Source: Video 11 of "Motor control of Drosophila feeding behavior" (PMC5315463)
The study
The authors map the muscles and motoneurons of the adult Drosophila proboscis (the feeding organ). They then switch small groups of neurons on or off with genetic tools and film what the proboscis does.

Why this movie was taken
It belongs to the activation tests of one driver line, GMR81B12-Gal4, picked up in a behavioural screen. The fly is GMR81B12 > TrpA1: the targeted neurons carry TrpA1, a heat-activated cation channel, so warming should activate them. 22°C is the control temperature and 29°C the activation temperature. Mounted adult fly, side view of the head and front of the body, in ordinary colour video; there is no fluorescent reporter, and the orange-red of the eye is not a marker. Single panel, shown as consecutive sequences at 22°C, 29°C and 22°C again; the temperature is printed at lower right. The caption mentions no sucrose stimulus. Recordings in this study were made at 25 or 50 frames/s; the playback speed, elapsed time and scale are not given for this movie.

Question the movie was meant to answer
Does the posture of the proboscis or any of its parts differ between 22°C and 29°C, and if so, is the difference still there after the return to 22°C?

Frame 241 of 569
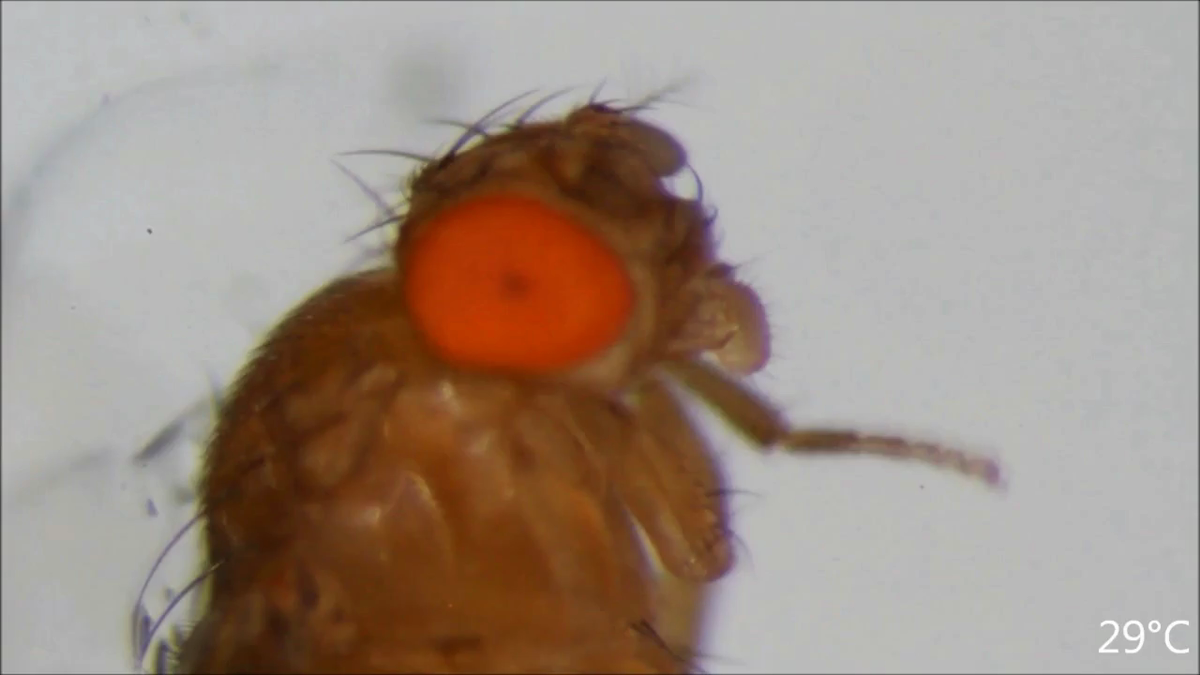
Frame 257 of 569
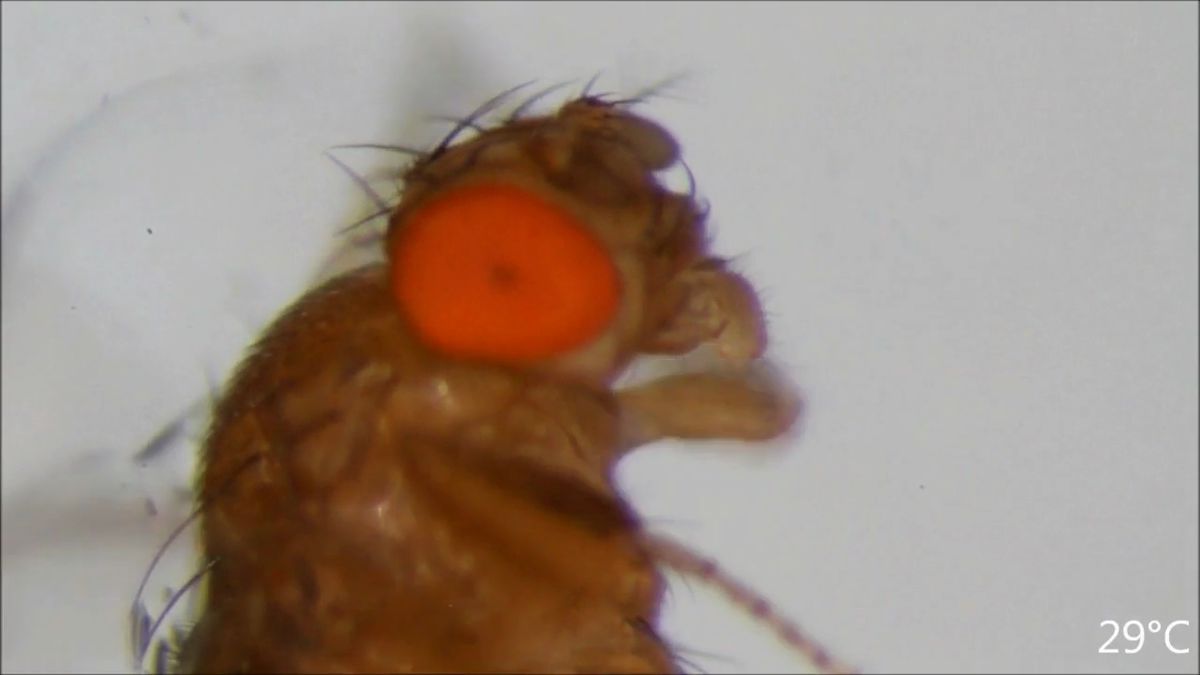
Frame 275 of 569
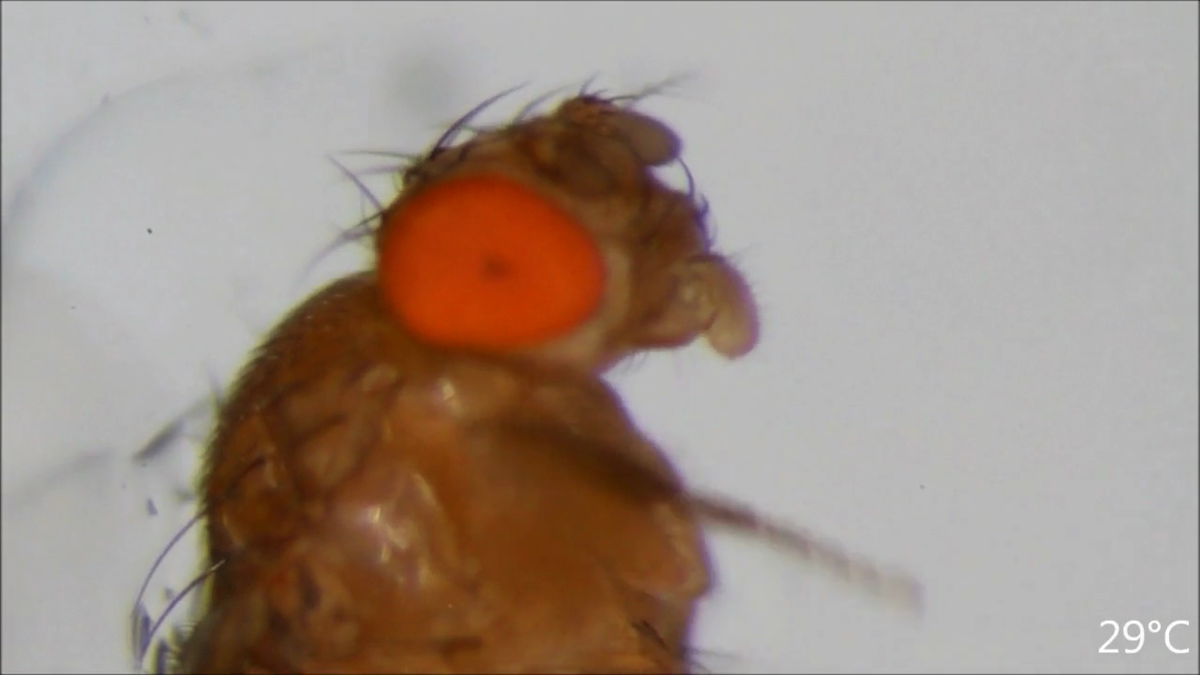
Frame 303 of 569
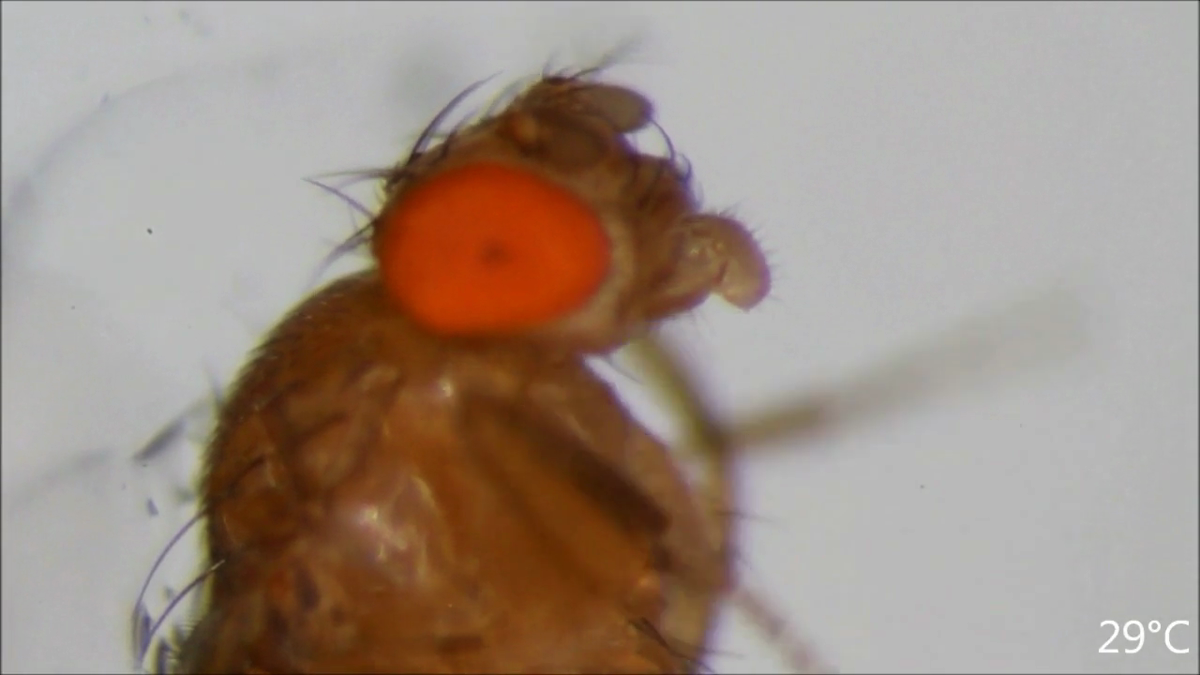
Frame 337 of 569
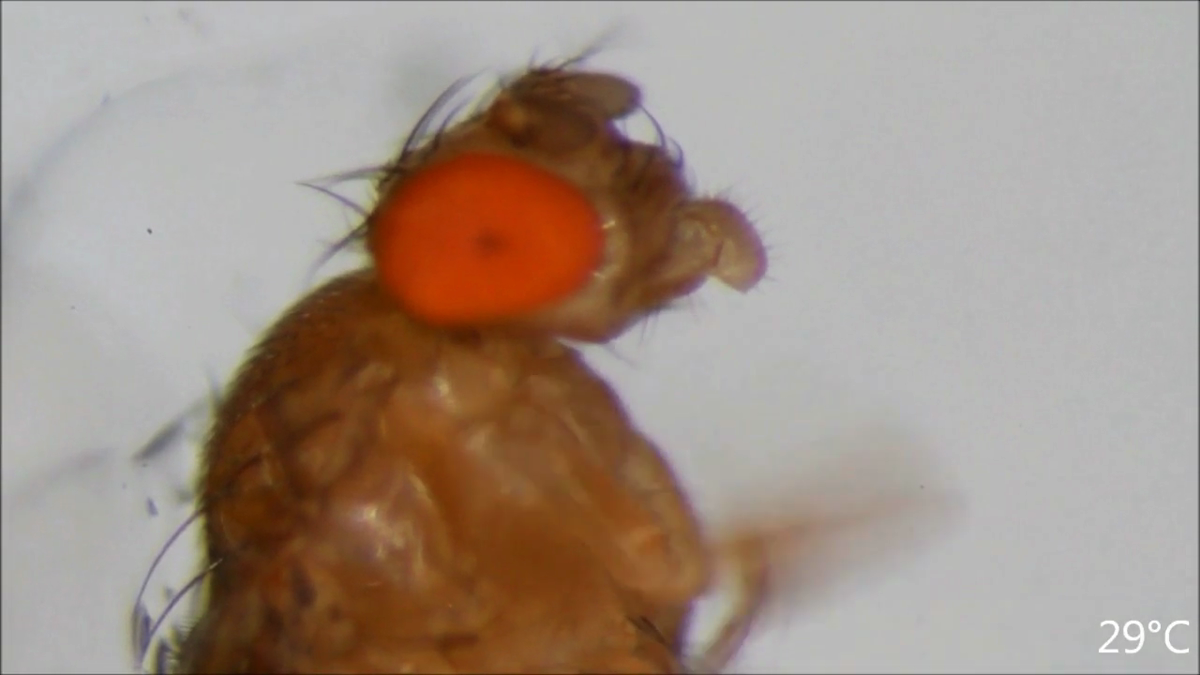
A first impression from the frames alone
Labellum held forward for the whole 29°C sequence, without the full extension program, then fully refolded. Seen: at 22°C (93, 171, 235) the labellum is tucked against the lower face. At 29°C (241, 282, 337, 397) it stands forward on an exposed pale stretch with a notch behind it. At 22°C again (433, 493, 567) it is tucked, and its relation to the eye matches the first baseline once head tilt is allowed for. There is no rostrum swing, full haustellum unfolding or clear pad spreading. Known: TrpA1 depolarises neurons when warm, and other work finds this line in motoneuron 6, a labellar extensor. Inference: one distal joint can be driven and held apart from the rest of the extension sequence. Both transitions are hidden by cuts, so latency is unknown.

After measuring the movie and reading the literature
Heat-activated neurons hold fly mouth lobes forward
Warming this fly, whose labellar motor neurons carry a heat-sensitive channel, makes the tip of its mouthpart stand forward until it cools, which is exactly the result the source paper reports, counts and controls for.

What could not be tested comes first. No film of flies lacking the driver or TrpA1 is available, both transitions are cut out, and the return to 22°C has no frames at the same head tilt as the other sequences. Cause and mechanism rest on the paper, not on my pixels.

In this one fly, the labellum, the paired lobes at the tip of the proboscis, stands forward in the 29°C take and is tucked in both 22°C takes. The takes are joined by cuts at 241 and 429. In an eye-based frame the silhouette 10 degrees below the eye axis reaches 226, 274 and 217 px in the three takes; at 30 degrees, 230, 172 and 227 px. A forward-minus-ventral index has medians of -4, 86 and -9 (38, 107 and 140 usable frames). At matched tilt the first two takes still separate, -4 against 83 (27 and 65 frames).

Some results go against a simple reading. The index depends on pose: 10 of 38 first-baseline frames exceed 20, though all ten show a tucked labellum. The warm posture is not unbroken: forelegs push the proboscis down at 408-409, and it is forward again by 411. A slow decline of the index at 29°C is mostly head rotation, with about 3 degrees unresolved.

The effect recurs in the one other activation movie of this driver. There the tip comes forward by 163 after red light at 160 and refolds by about 234 after light-off at 228. Other drivers give haustellum extension or rostrum lifting.

The paper already says all this. It reports constant labella extension at 29°C, cites this video, and shows matching stills in Figure 7A. Its counts are 46/47 TrpA1 flies against 0/24, 0/26 and 0/23 controls, 70/70 with Chrimson, and 15/16 for silencing. Figure 9 shows sucrose-evoked extension distance is not significantly altered. Figure 10 assigns motoneuron 6 to labella extension. Silencing also lengthened the time to rostrum lifting.

PMC7316511, opened, obtains labellar extension with a more selective mn6 line. It also finds motor neurons 10 and, stochastically, 1 in GMR81B12, and side effects at neighbouring joints. So 'one joint driven alone' is an inference; accompanying haustellum movement was not measured.

Conclusion: a real effect with the right explanation, and the intended, published result of this movie. Nothing in it is new.

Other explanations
1. Heat alone. About 0.01. Against: 0/24, 0/26, 0/23 controls; light gives a similar posture in 1 of 1 movie. Limit: no control movie to view.
2. Head tilt or view. About 0.01. For: tilt differs between takes and the index depends on pose. Against: tilt-matched 22 v 29°C frames still separate. The return take could not be matched.
3. Leg mistaken for the labellum. Under 0.01. Against: tip visible forward in leg-free frames. Legs do touch and push it at 406-410.
4. Spontaneous extension. About 0.01. Against: sustained over a whole take, apart from the leg contact, with no rostrum swing; Gr5a activation is reported to give repeated complete extensions.
5. Material contribution from other motor neurons in the driver. About 0.05. For: a check. Against: mn1 is a retractor; the mn6 split line also gives labellar extension.
6. Some haustellum displacement with the labellar extension (compatible with the best explanation). About 0.4, not measured. For: exposed pale stretch; side effects at other joints reported in PMC7316511.

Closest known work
PMC5315463 (opened, source): same movie, same claim, with counts and controls. Left over: only a frame-by-frame trace of this one fly and the brief yielding to leg contact.
PMC7316511 (opened; McKellar et al. 2020): mn6 split-GAL4 (GMR18B07 and GMR81B12 halves) gives labellar extension with CsChrimson and impaired extension with TNT, n = 16 flies/genotype. Same effect; differs in actuator and a more selective driver; adds extra motor neurons in GMR81B12 and side effects at other joints.
PMC9882754 (not opened, abstract only): labellar mechanosensory circuit; different question.
Nothing of the finding is left as new.

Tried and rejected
My earlier statement that legs explain the high first-baseline index values was wrong in part: 3 of the 10 frames have no leg across the labellum. My earlier statement that 408-409 were leg contamination was also wrong: the proboscis is really pushed.
Relaxation during 29°C: mostly head rotation by registration, about 3 degrees unresolved, so neither claimed nor fully excluded.
Latency: impossible in Video 11 because of cuts; only frame counts in Video 12, with duplicates.
Haustellum swing in Video 12: exposure changes with the light; not measured. The extent measure there is also affected by legs at 232-233.
Tilt-matched comparison with the second 22°C sequence: no overlapping frames.

